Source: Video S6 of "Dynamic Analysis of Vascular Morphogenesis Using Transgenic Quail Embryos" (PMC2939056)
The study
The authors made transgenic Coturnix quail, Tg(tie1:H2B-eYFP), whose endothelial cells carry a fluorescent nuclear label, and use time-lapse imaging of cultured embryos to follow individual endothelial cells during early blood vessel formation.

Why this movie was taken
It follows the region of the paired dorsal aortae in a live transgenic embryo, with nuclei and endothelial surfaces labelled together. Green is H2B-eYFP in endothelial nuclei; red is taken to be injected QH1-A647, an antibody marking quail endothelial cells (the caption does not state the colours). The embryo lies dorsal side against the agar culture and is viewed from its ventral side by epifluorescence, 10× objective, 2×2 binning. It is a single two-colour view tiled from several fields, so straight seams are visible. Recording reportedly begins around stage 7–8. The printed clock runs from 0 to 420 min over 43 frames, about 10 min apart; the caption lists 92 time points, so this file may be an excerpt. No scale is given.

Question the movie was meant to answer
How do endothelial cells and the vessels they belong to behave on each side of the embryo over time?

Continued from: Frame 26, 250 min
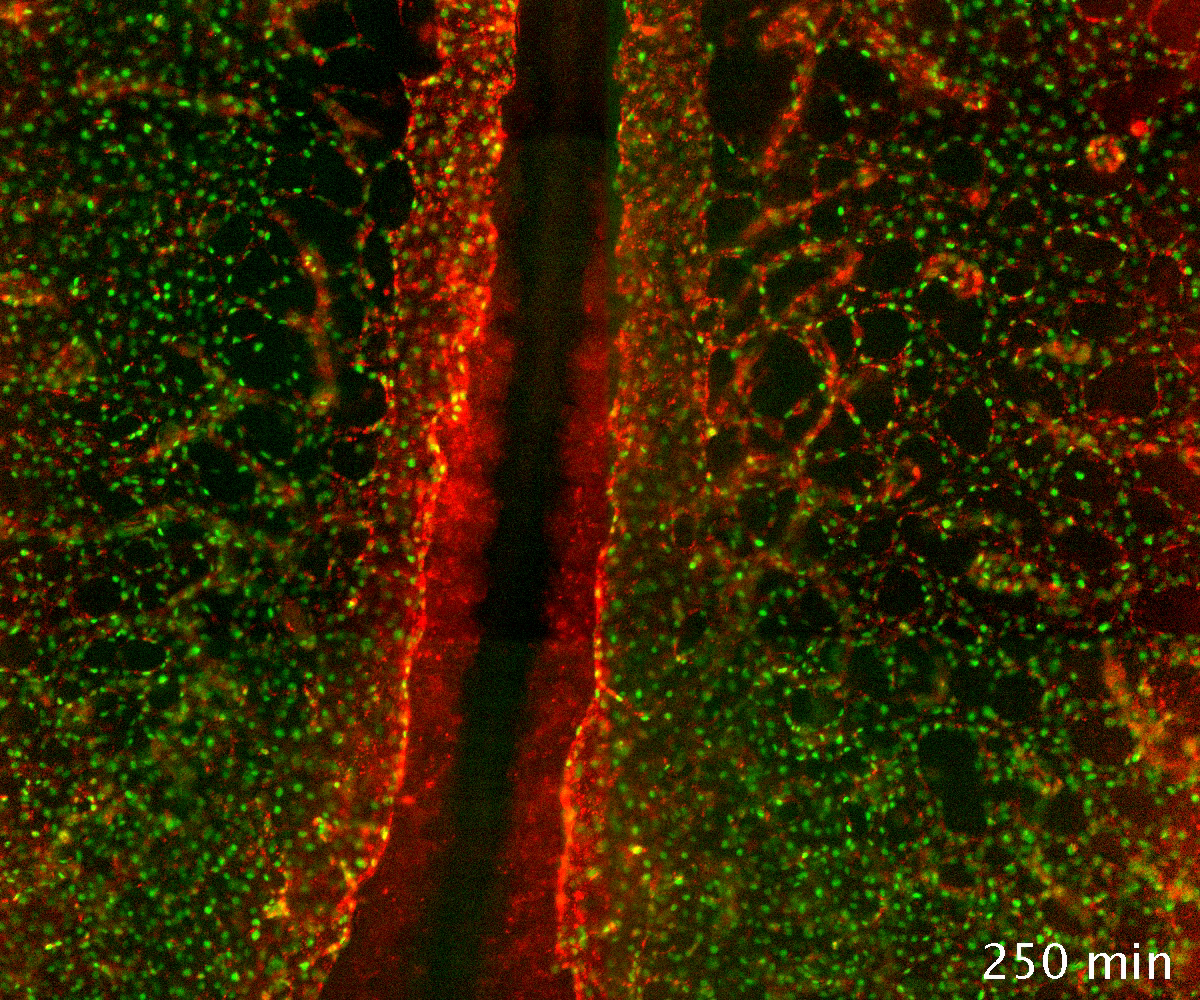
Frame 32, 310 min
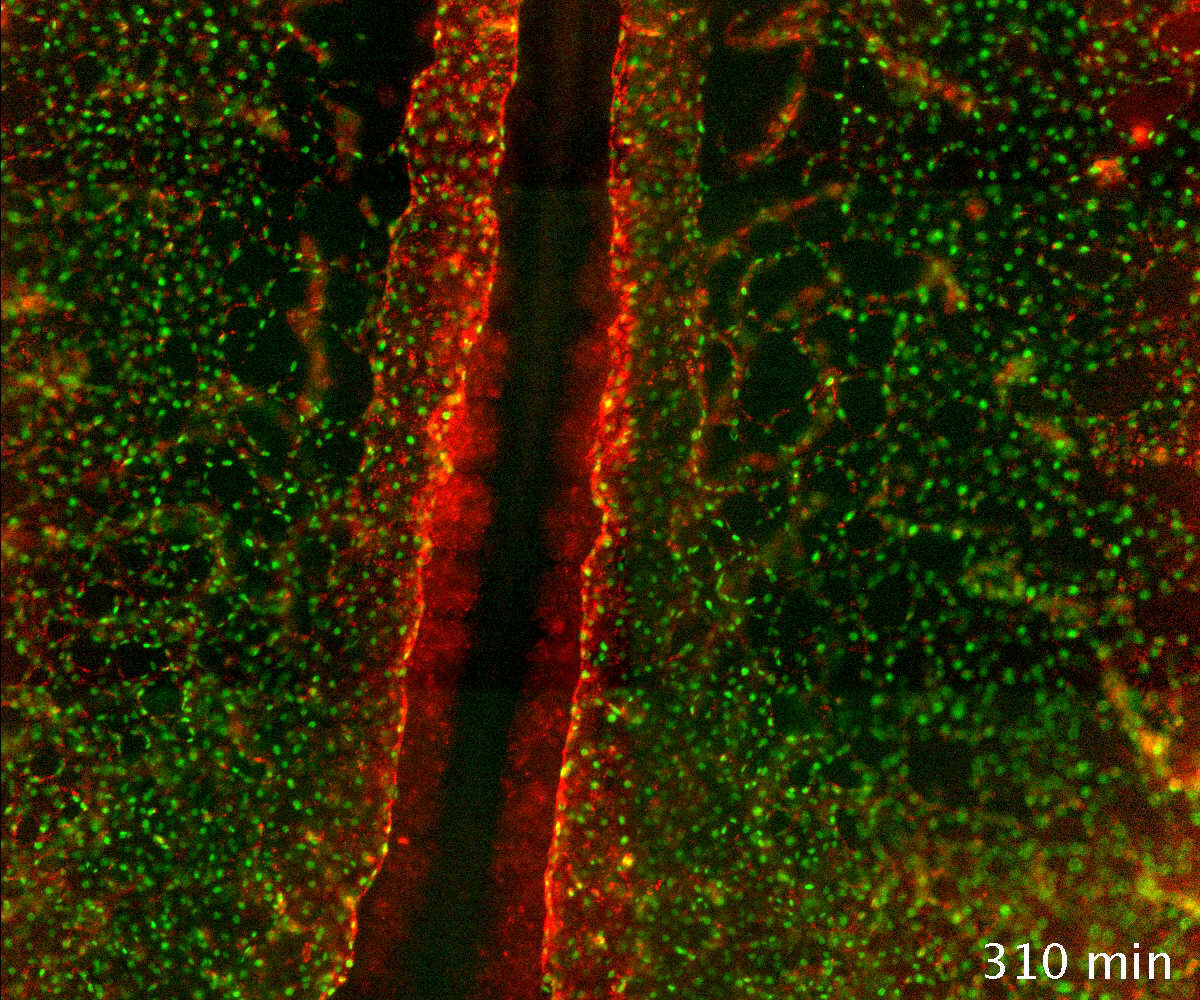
The aortae are now separating their outer walls from the plexus, so smoothing spreads from the medial wall to the lateral one. Beside the earlier-maturing aorta, small headward islands bounded by thin strands disappear, leaving a cleaner edge against a wider avascular zone. Farther tailward the same wall has moved outward, so some strands were probably absorbed, while others may have retracted. Opposite, several oblique feeder vessels have thinned or vanished, suggesting pruning, though falling QH1 and focus could mimic some loss.

Inside the vessels a new motion begins. Aortic nuclei on both sides slide headward past the blocks beside the midline, by roughly a tenth of a block length in this hour, while the far plexus drifts slightly tailward. Endothelial cells are therefore starting to move along the vessel rather than only being carried with the tissue.

The later-assembling aorta keeps converging. Its medial dent straightens and its step now lies farther headward, because the wall tailward of it moved inward. Its medial QH1 line now runs the full length, but part of that brightening comes from crossing a tile seam.

The repeated blocks flanking the dark midline are probably somites with nonspecific signal. The medial walls lie partly over them, leaving the inner parts of the blocks and the midline endothelium-free.

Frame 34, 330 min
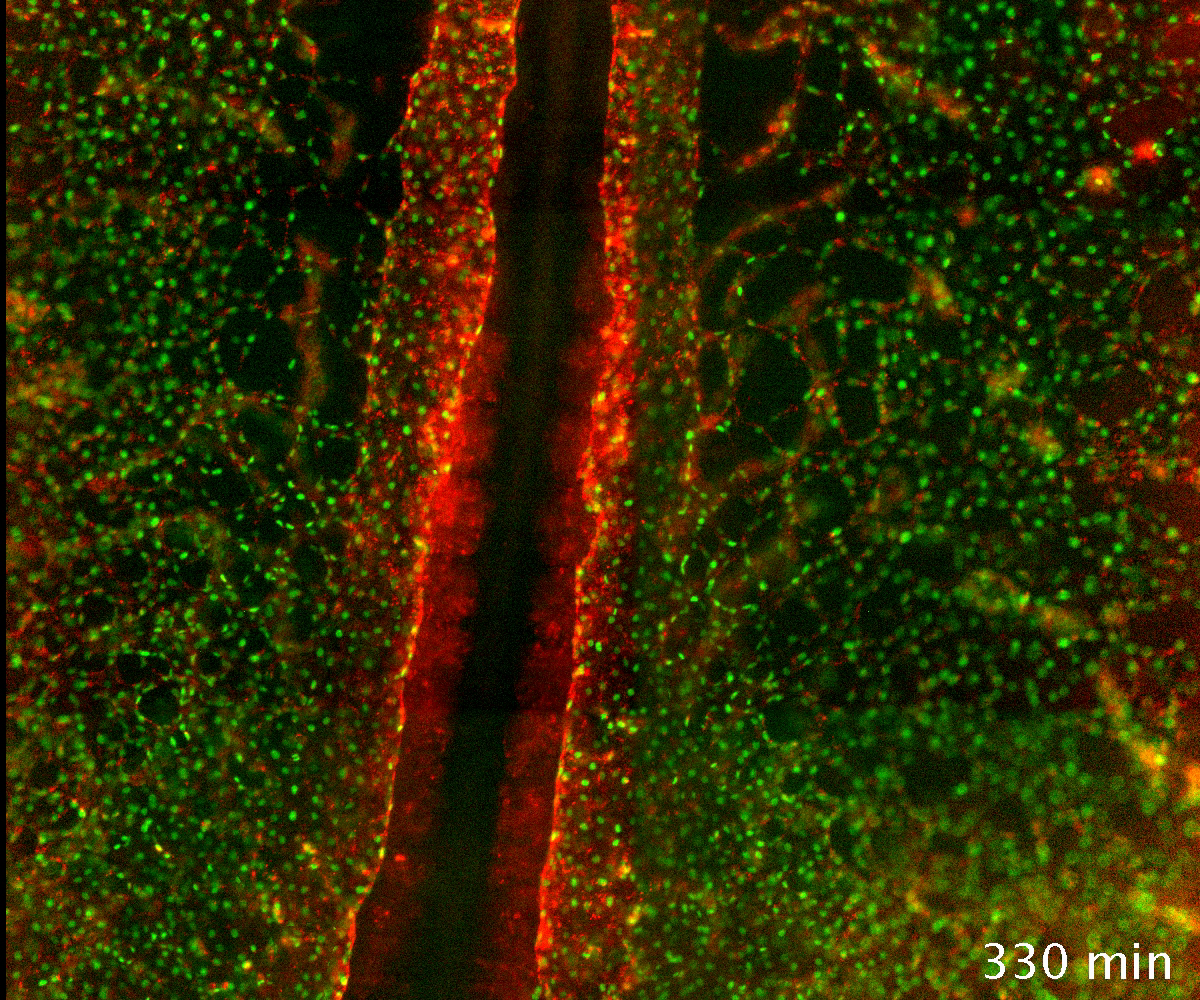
The later-assembling aorta is still converging, now more by shifting as a whole vessel than by widening. Both its walls edge slightly medially while the large avascular island beside it stays nearly in place. The other aorta's medial wall barely moves, so most of the small narrowing between them comes from one side. Local tissue movement or active endothelial migration could pull the vessel inward; realigned tiles limit the measurement.

In both aortae, nuclei keep sliding headward while the somites beside them shift slightly tailward, separating by about a tenth of a somite length in 20 minutes, which is faster than over the previous hour. Because neighbours move together and the two sides match, this looks like collective movement of endothelium within the vessels.

The later aorta's lateral wall remains a distinct row of nuclei headward, but tailward it still grades into plexus. There, a small loop keeps the curved row of elongated nuclei along its edge, so the mesh beside the tail is holding its pattern. The larger headward islands and their feeder vessels also persist, so the earlier thinning has not become wholesale pruning.

The medial walls stay continuous and the midline is still endothelium-free.

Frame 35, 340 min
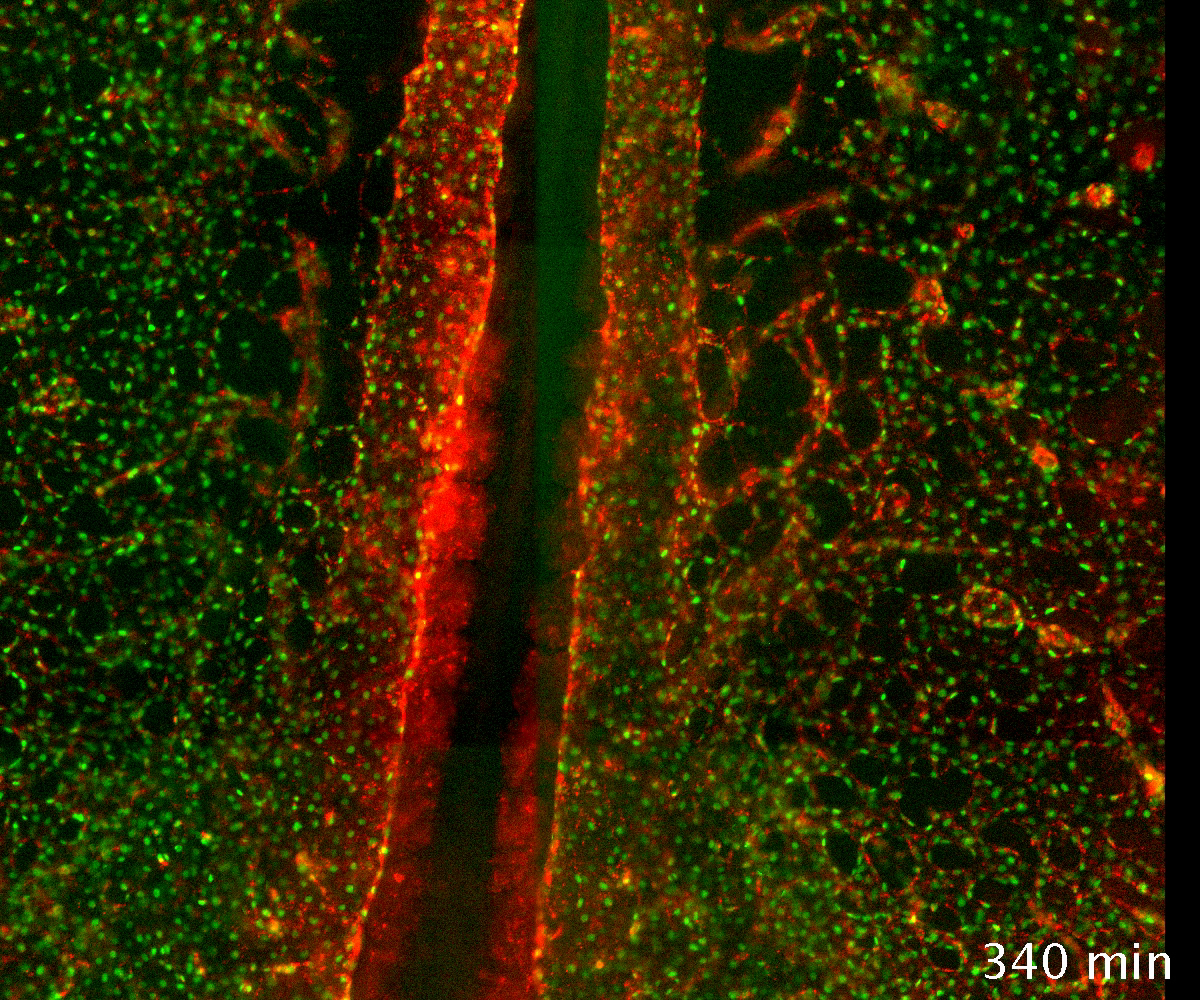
The endothelial network probably changed little in these 10 minutes; a refocus and tile realignment instead reveal how it is organised. Lateral to the later-assembling aorta, tissue that looked like a haze of nuclei resolves into a plexus, with many avascular islands rimmed by QH1 and elongated nuclei that lie along the rims. So many meshes could hardly form together in one interval, so the plexus was probably already there. Farther out, a blurred clump becomes an oval ring of endothelial cells around a dimmer centre, which could be a widened vessel or a blood island; a lumen remains unproven.

Oblique feeder vessels also look crisper, supporting persistence rather than wholesale pruning. This aorta's lateral wall can now be traced somewhat farther tailward, so the earlier impression that it graded into plexus may partly reflect focus.

Aortic nuclei in both vessels continue their small headward steps. Both medial walls stay continuous, the step persists, and the midline remains endothelium-free; its new haze is diffuse tile background.

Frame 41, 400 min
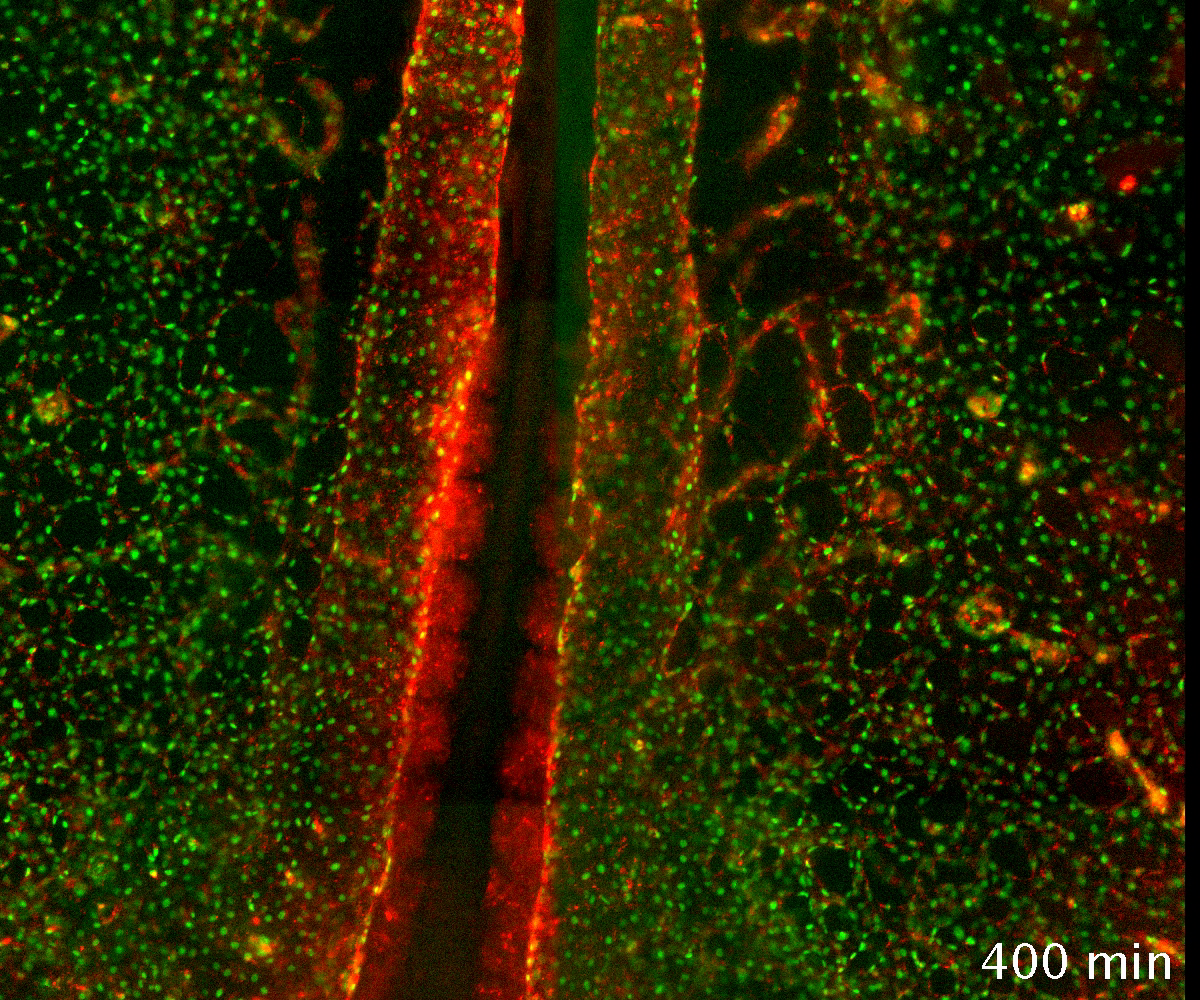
Endothelial cells are now streaming headward along both aortae. Over this hour nuclei in both vessels advance by roughly a third to nearly half of a somite length, while the somites beside them barely shift and the far plexus drifts slightly tailward, so whole-embryo drift cannot explain it. Headward is the upstream direction for blood leaving the heart along the aortae. In other vessels, endothelial cells migrate against flow [PMC4798962], but in quail, consistent flow is not yet present at HH10-11 [PMC3667859]; with no flow visible here, the guiding cue is a guess.

Both vessels also widen. Headward, the later-assembling aorta's medial wall moves inward while its lateral wall barely shifts; the earlier-maturing one gains on both sides. Cell spreading, recruitment or lumen expansion could do this. Beside the later aorta, small islands against its lateral wall lose many short links, leaving a beaded row of nuclei against open avascular space. One stout branch and a thin loop headward of it persist, so pruning appears selective, though focus still varies.

Paired blocks with clear clefts flank the midline, strengthening their identification as somites. The medial walls now run obliquely across these blocks, and headward they come close to the dark midline without crossing it, so the axial barrier does not keep endothelium off the somites.

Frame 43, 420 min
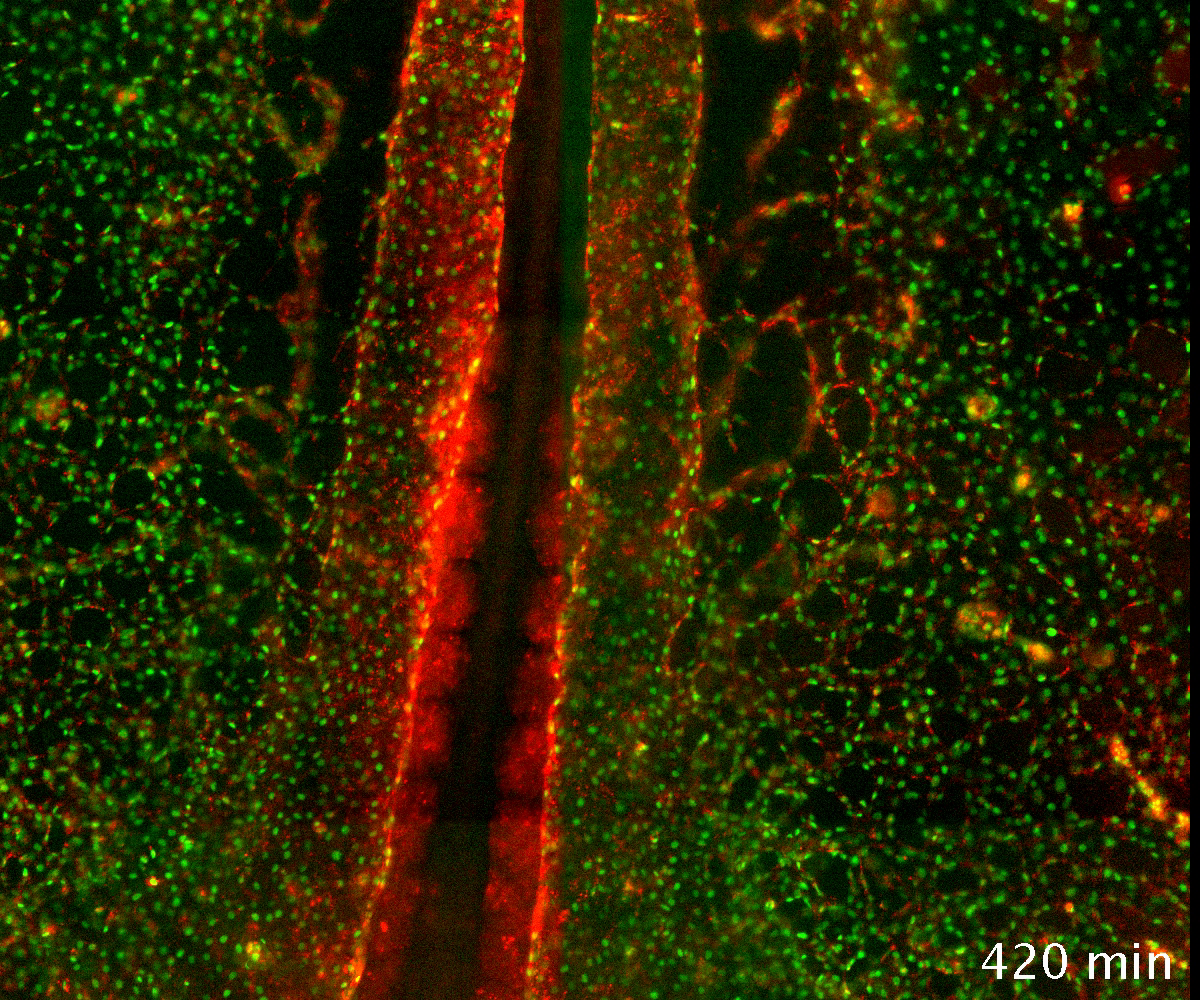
The aortae keep reshaping at much the same slow pace. Headward, both still widen slightly and the strip between them narrows by about a tenth in these 20 minutes, matching the rate of the preceding hour, so convergence has not stopped. Nuclei in both vessels also continue headward past the somites, by a little over a tenth of a somite length, so endothelial movement along the vessel is sustained.

Beside the later-assembling aorta, the thin loop that survived earlier loses most of its sharp rim from about 410 min. The broad, blurry strand next to it was already there, so the change is loss or defocus of the thin rim rather than a new vessel; a fine link to the wall remains headward. The stout branch just tailward persists, supporting selective pruning. The distant endothelial ring stays filled with nuclei and QH1, as it was before this interval, which would fit rounded cells in a blood island, though it is also less sharply focused.

Somite clefts remain clear, and endothelium still does not cross the midline. Overall, the two sides started unequally yet reached similar continuous aortae; lumens and flow remain unproven.

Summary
The dorsal aortae form by vasculogenesis: endothelial cells gather into cords and a plexus beside the axis, then fuse and smooth into continuous vessels. At 0 min one aorta is nearly continuous while the other is a row of separate clusters. Segments fuse end to end on the later side by 20 and 70 min, and sprouts anastomose on the earlier side by 40 min. The earlier aorta runs unbroken through the view by 130 min. The later one catches up by 190 min, after its last gap is bridged medially at about 160 min around a trapped avascular island. Medial walls then straighten (200–250 min), and lateral walls separate from the plexus (310–400 min) as many fine links disappear and some stouter branches persist. Headward, both aortae widen by roughly half after 130 min and the strip between them narrows to about a third of its starting width, still shrinking at 420 min. Somite blocks are recognisable by 310 min; the medial walls come to lie over them but never cross the midline. From about 250–310 min, endothelial cells in both aortae move headward past the somites, most clearly from 340 to 420 min. Lumens and flow are never resolved.

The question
The movie answers this well for vessels and partly for cells. The two sides start unequally (0 min), follow the same sequence of fusion, widening, wall smoothing and pruning, and end as similar continuous aortae (250–420 min). Cell behaviour changes with time. Early on, caudal clusters move with their shape preserved (0–20 min), and aortae and nearby plexus shift medially together (40–70 min), so tissue carries much of the endothelium; sprouting and bridging (40 and 150–160 min) show local rearrangement. At 190–250 min aorta, plexus and somites drift headward alike. Later the aortic nuclei move headward while the somites barely shift, by up to nearly half a somite length between 340 and 400 min, on both sides. That is movement of cells within the vessels. Short tracks support it, but crowded nuclei, a refocus at 340 min and realigned tiles leave long lineages, division and the wall in focus unsettled.

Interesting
Aortic cells stream headward on both sides late in the movie (310–420 min). This is upstream for aortic blood, yet quail at HH10–11 lack consistent flow [PMC3667859], so migration may start before or with circulation. I am confident of the movement, not of its cue; tracking it with and without heartbeat block would test for flow.

The later aorta's gaps are linked laterally first; then medial lips meet and trap an island (0–20, 150–160 and 190–240 min). The plexus may supply aortic cells. I am fairly confident in the pattern, less in the cell source; photoconverting plexus cells beside a gap and tracking them would test it.

The medial walls advance over the somites but stop at the midline (310–420 min), although early spikes probe the axial strip (20–70 min). A midline signal may exclude endothelium more strongly than somites do. The cause is speculative; removing the notochord or implanting BMP or noggin beads on one side would test it.

